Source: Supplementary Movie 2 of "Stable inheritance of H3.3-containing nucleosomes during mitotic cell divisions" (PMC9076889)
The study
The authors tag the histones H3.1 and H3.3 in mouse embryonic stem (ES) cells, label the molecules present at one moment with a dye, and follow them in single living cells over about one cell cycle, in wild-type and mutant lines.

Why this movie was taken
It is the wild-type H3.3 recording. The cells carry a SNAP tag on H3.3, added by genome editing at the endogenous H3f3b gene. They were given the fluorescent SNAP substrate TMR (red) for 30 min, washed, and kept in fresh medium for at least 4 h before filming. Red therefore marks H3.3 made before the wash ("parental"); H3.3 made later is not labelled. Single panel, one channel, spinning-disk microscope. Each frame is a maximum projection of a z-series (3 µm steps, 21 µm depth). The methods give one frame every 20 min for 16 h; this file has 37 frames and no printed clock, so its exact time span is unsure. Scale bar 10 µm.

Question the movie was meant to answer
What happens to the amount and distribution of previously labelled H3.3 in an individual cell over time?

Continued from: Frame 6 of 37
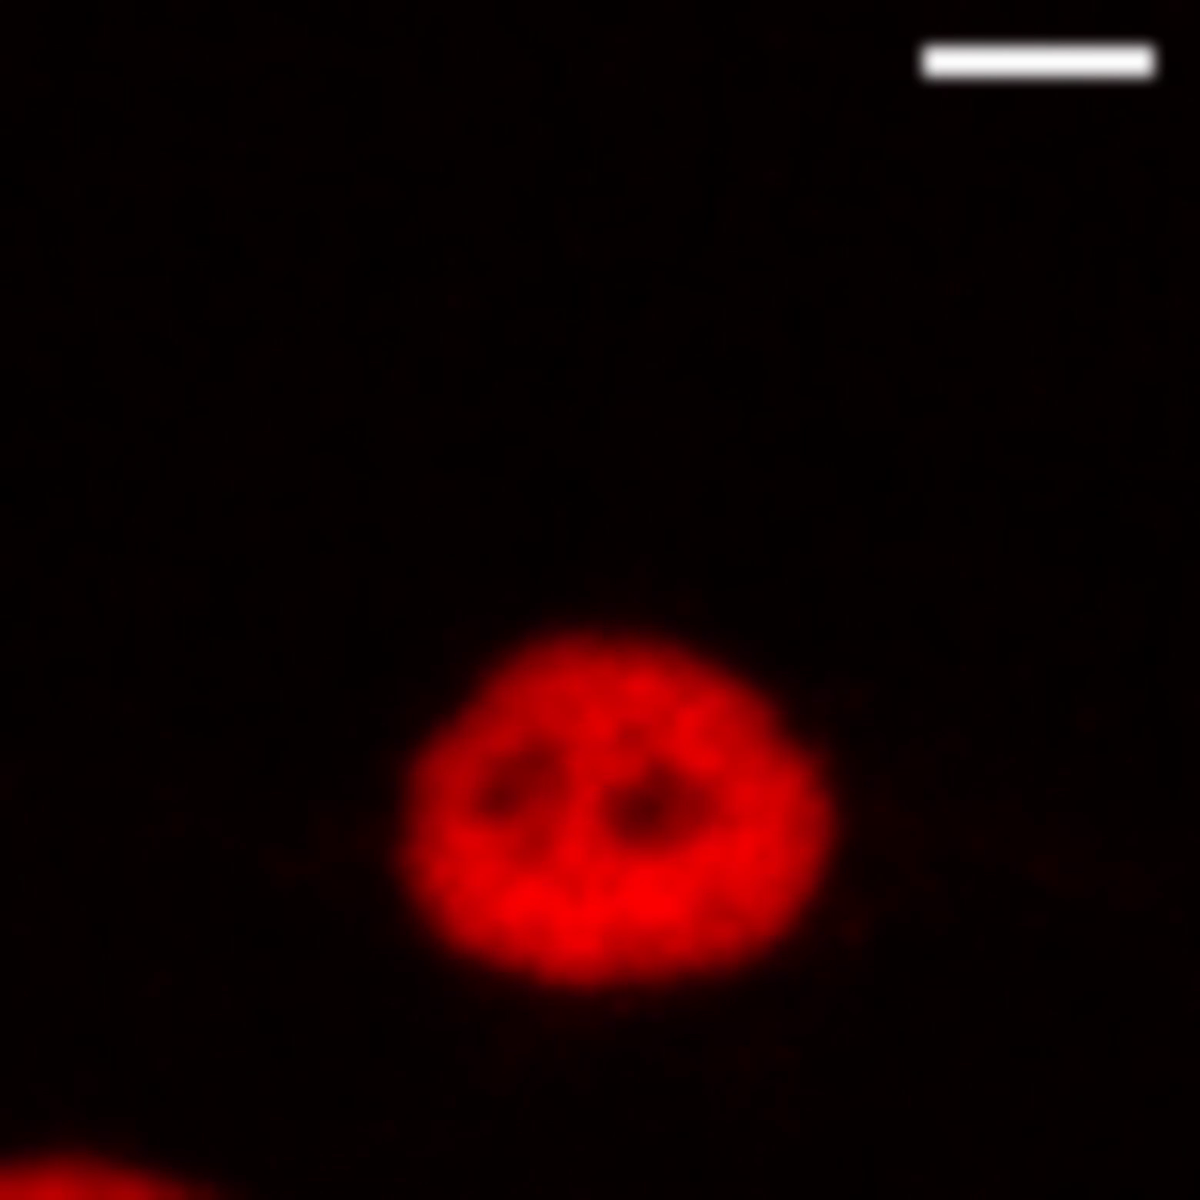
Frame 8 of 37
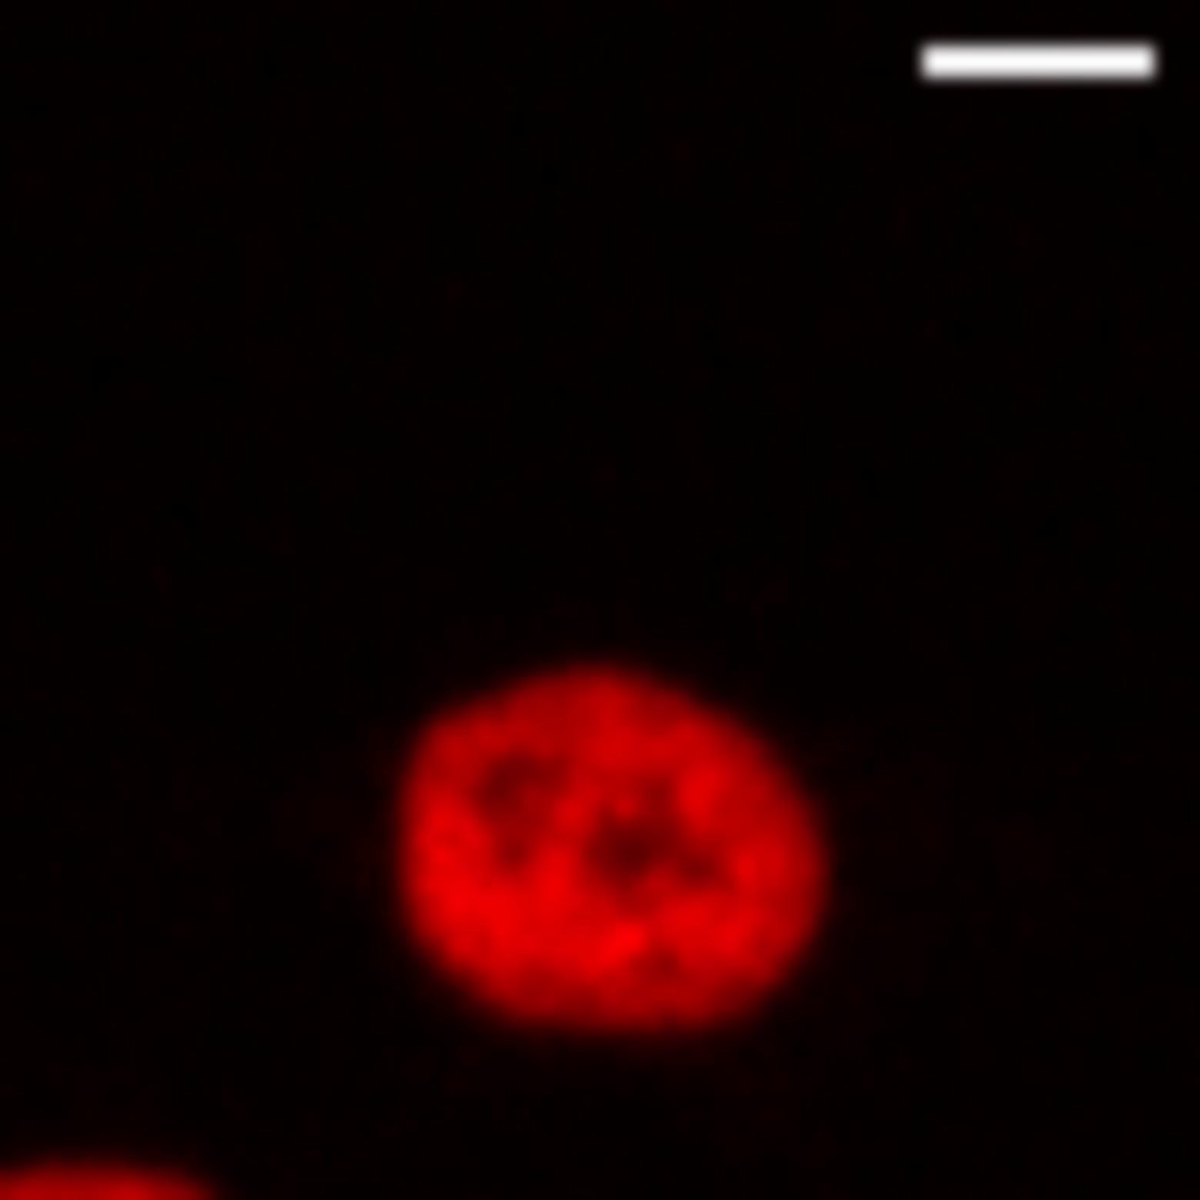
The nucleus is turning inside the cell, carrying its chromatin round largely as a unit. A line joining the two putative nucleoli swings by about 20 degrees, mostly in the first of the two steps, while their spacing barely changes. In other cells, microtubule motors and actomyosin coupled to the nuclear envelope rotate nuclei, and something similar probably acts here. Some out-of-plane roll is also likely, because both H3.3-poor pockets become more lobed; remodelling of the nucleoli themselves is possible. The nucleus shifts about 1.5 µm, and the neighbour recedes, then largely returns.

The nucleus also gains about 7% in projected area, to about 18.5 by 15 µm, so it now covers nearly a quarter more than at the start. TMR-H3.3 dims by about 4% per area and stays in uncondensed chromatin, while its summed brightness holds. This fits enlargement spreading retained parental H3.3, not progressive eviction or bleaching. The nuclear edge facing the neighbour remains brightest although the nucleus has turned, which points to tilt or optics more than to a region rich in old H3.3.

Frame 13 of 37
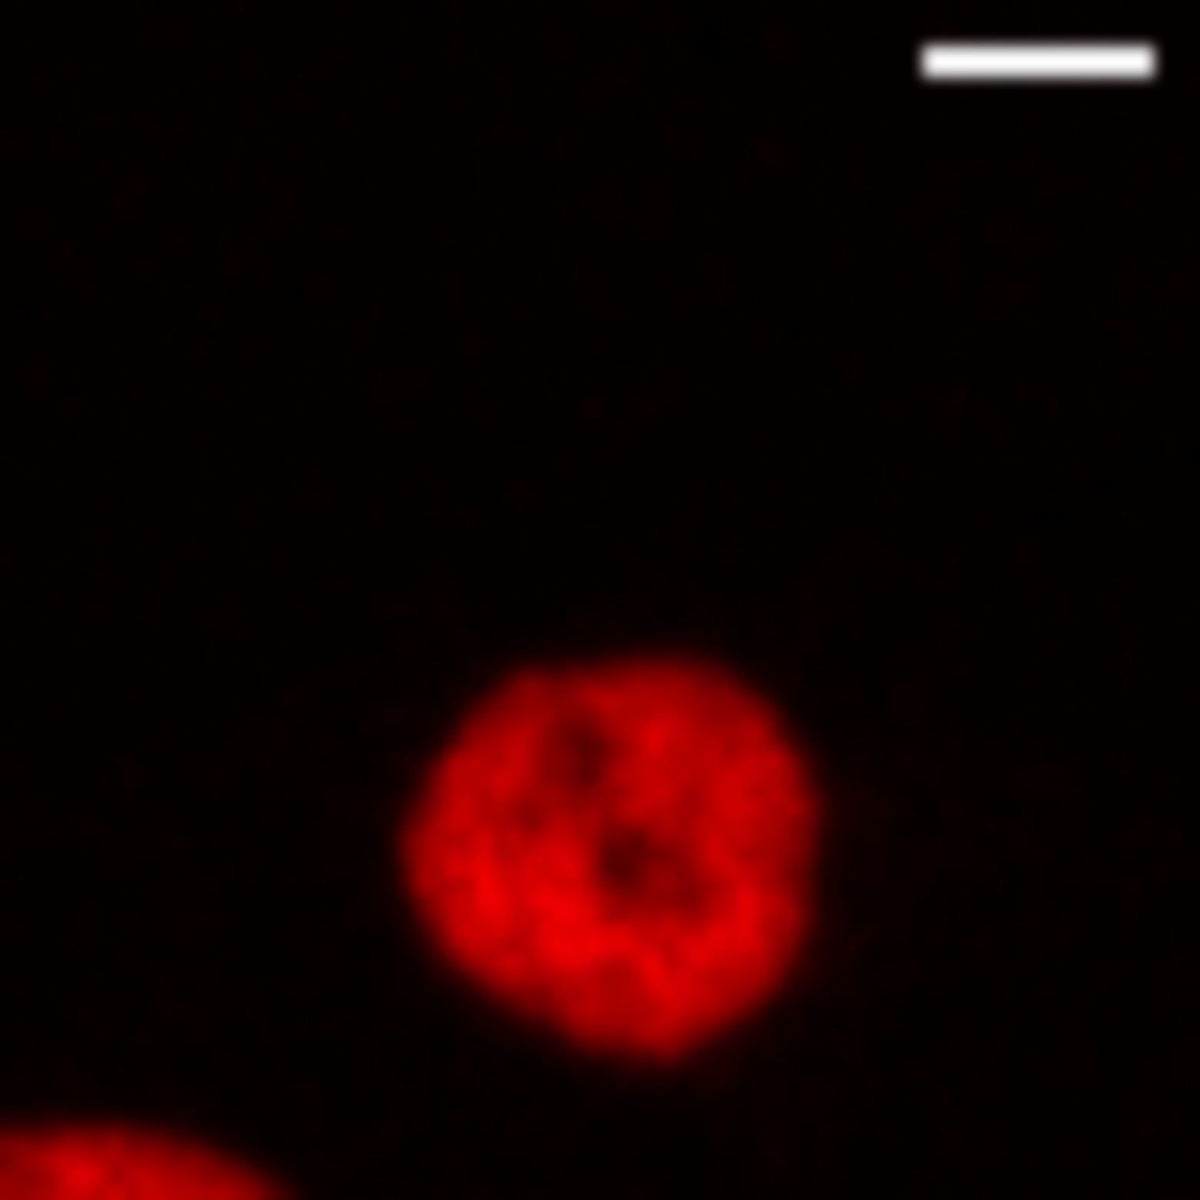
The nucleus keeps turning within the cell over a nominal 100 min. The line between the two putative nucleoli swings by a net 40 degrees or so, with a partial reversal on the way, while their projected spacing stays between about 5 and 6.5 µm and the nuclear centre shifts little overall. Fluctuating pulls from microtubule motors and actomyosin on the envelope would explain such uneven turning better than one steady drive, though some out-of-plane roll is likely. The outline becomes rounder and slightly angular, about 18 by 17 µm, with a net gain of only about 3% in area. The central H3.3-poor pocket becomes rounder, then lobed again, favouring a changing view over steady nucleolar remodelling.

Parental H3.3 remains in uncondensed chromatin. Its brightness dips and recovers in mirror image to the nuclear area, ending about 4% lower, while the summed signal stays steady. The dips therefore reflect spreading and gathering of the same histone, and turnover is too slow to detect here. The half facing the neighbour remains brighter despite the rotation, which points to tilt or optics rather than a fixed H3.3-rich chromatin region. The neighbour's nucleus moves about 2 µm closer.

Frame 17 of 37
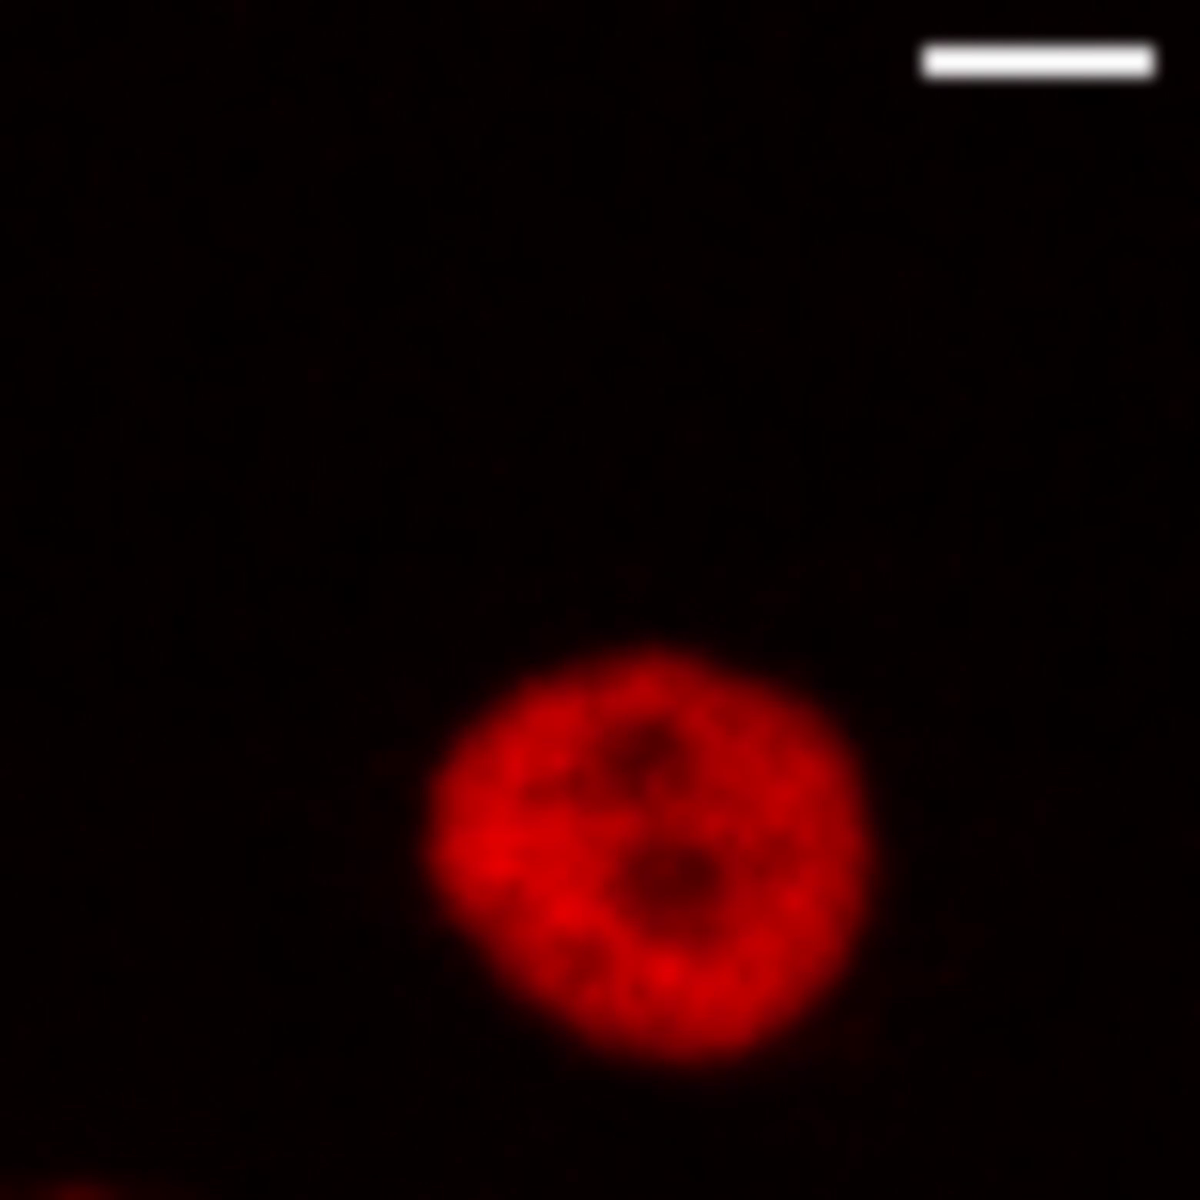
The nucleus is probably enlarging as the cell moves through interphase, although flattening would also widen its outline. Its projected area rises by roughly 10%, to about 19 by 17 µm, mostly in the first two steps, and then holds. Set against 17 by 13 µm at the start, it has gained nearly 40%. True volume growth dilutes TMR-H3.3 locally without any histone loss, so the summed nuclear signal is the better test of retention, and that sum has stayed within a few percent since the start. S phase cannot be inferred from size alone.

The nucleus also deforms briefly, with a notch in its edge that disappears within a step and a pointed corner that later rounds off, as expected of a soft envelope under changing cytoskeletal forces. The line between the putative nucleoli swings about 35 degrees in the first step, then returns most of the way, which again indicates fluctuating torque or roll.

Parental H3.3 stays in uncondensed chromatin. It dims by about 8% per area, matching the gain in area, so the histone appears diluted through a larger nucleus and retained.

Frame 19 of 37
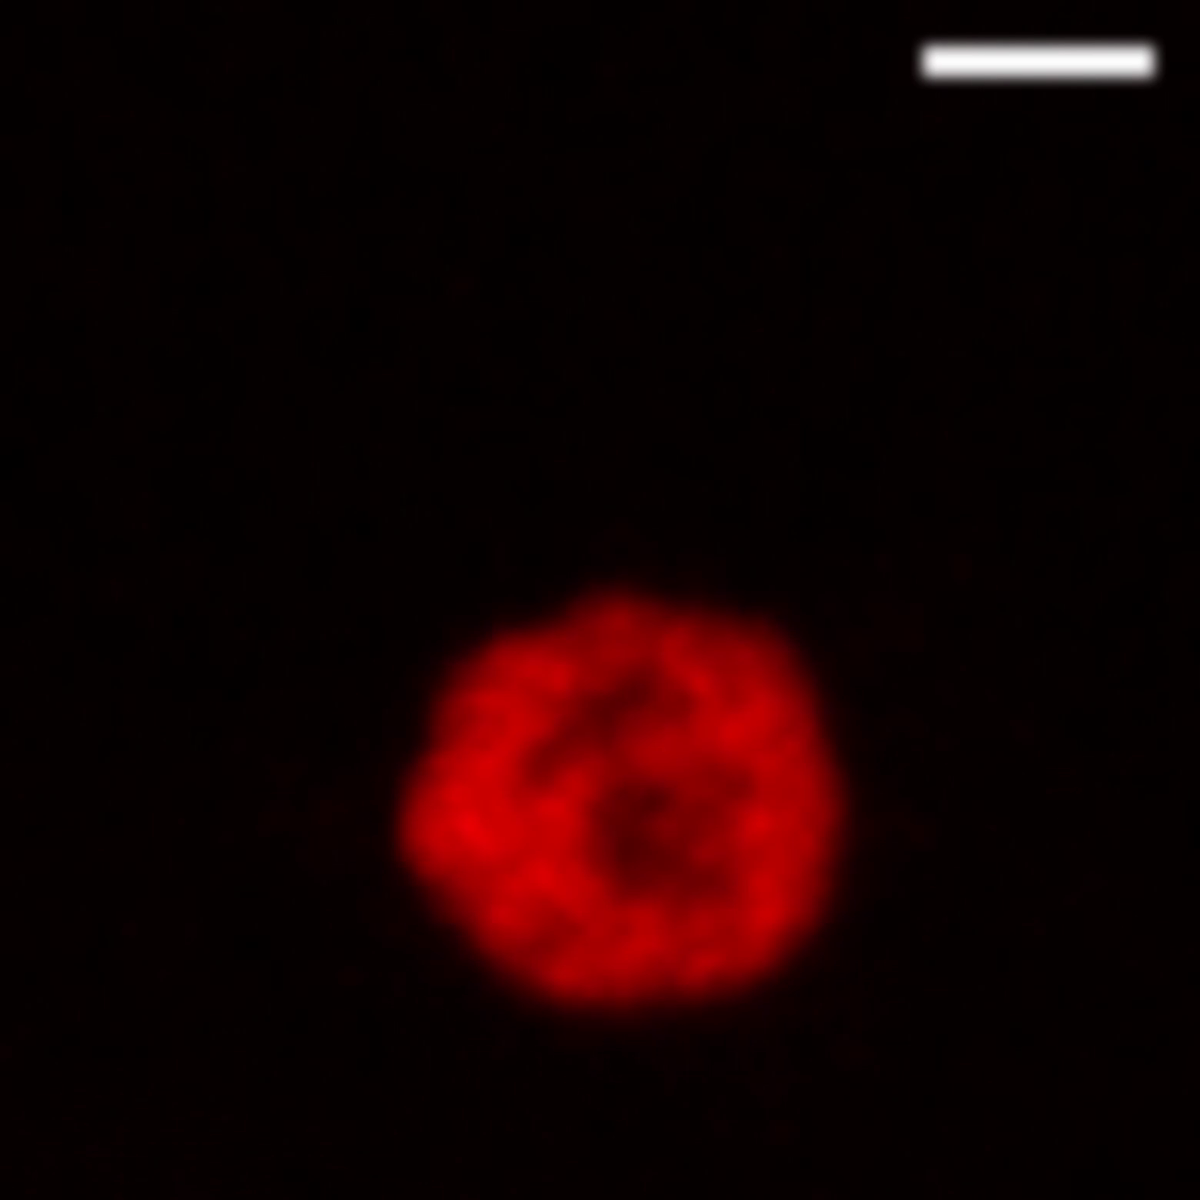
The nucleus undergoes another reversible deformation and moves relative to its neighbour. It lengthens to about 20 µm and then returns to about 19 by 17 µm, with only about 2% net gain in projected area. It first shifts about 1 µm toward the neighbour, whose nucleus enters view a little more, then moves about 3 µm away as the neighbour disappears. These opposed movements rule out stage drift as the sole cause and fit cell crawling or changing contact forces.

The line between the putative nucleoli swings roughly 30 degrees and then swings back, so the nucleus rocks to and fro, again suggesting uneven torque. One H3.3-poor pocket ends as an oblique band and the other becomes broader and less sharply bounded. Out-of-plane roll probably explains this, although nucleolar enlargement or remodelling cannot be excluded.

The cell keeps parental H3.3 in a largely intact pattern, with mean TMR-H3.3 brightness down only about 2%, in step with the area. The coarser chromatin texture and lumpy edge do not resolve into chromosomes, so there is no clear sign of mitotic entry.

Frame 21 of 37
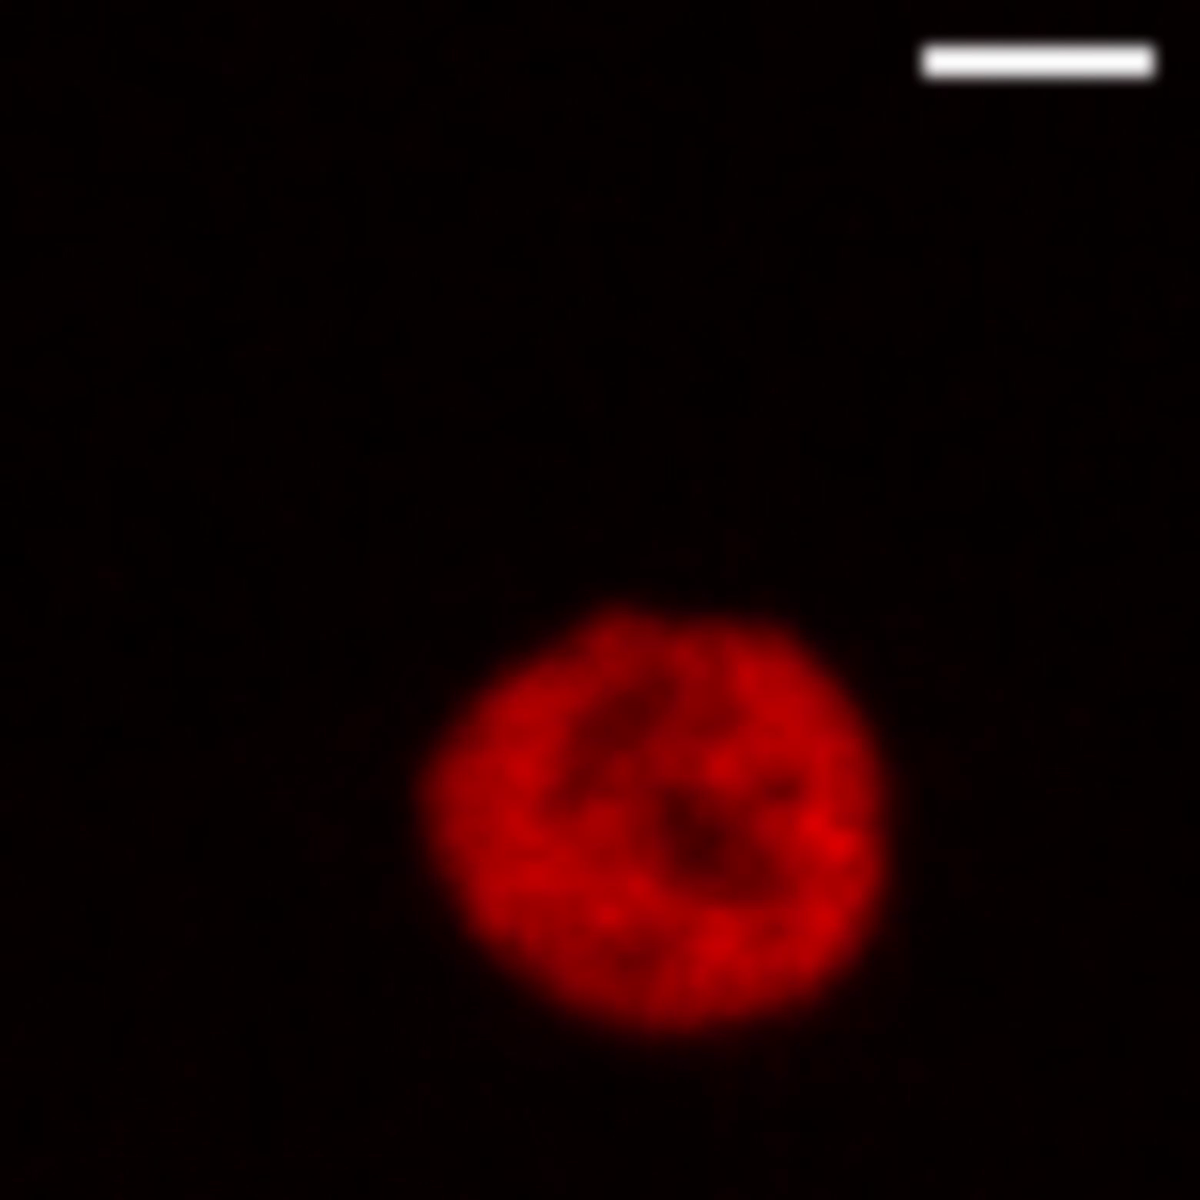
The cell stays in interphase and keeps its putative nucleoli as separate bodies while its nucleus drifts, turns a little and enlarges. The broad H3.3-poor pocket of frame 19 becomes narrower and better bounded, with a small satellite pocket now distinct beside it. The other remains an oblique band after looking more compact midway. A clear bridge of TMR-H3.3 chromatin separates the two main pockets, so they have not fused. The line between them turns by roughly 20 degrees, mostly in the first step; roll or changing focus probably explains the altered outlines.

The nucleus moves about 1.5 to 2 µm and ends near 20 by 17.5 µm. Its area rises about 7%, shared between both steps, to the largest value so far, roughly half as much again as at the start. Single steps can be deformation, but this long rise fits interphase growth.

Parental H3.3 remains spread through uncondensed chromatin. It dims about 7% per area, matching the enlargement, so no loss need be invoked. The brightest patch shifts from one nuclear edge to the opposite one without matching rotation, which favours tilt or focus over chromatin-specific retention.

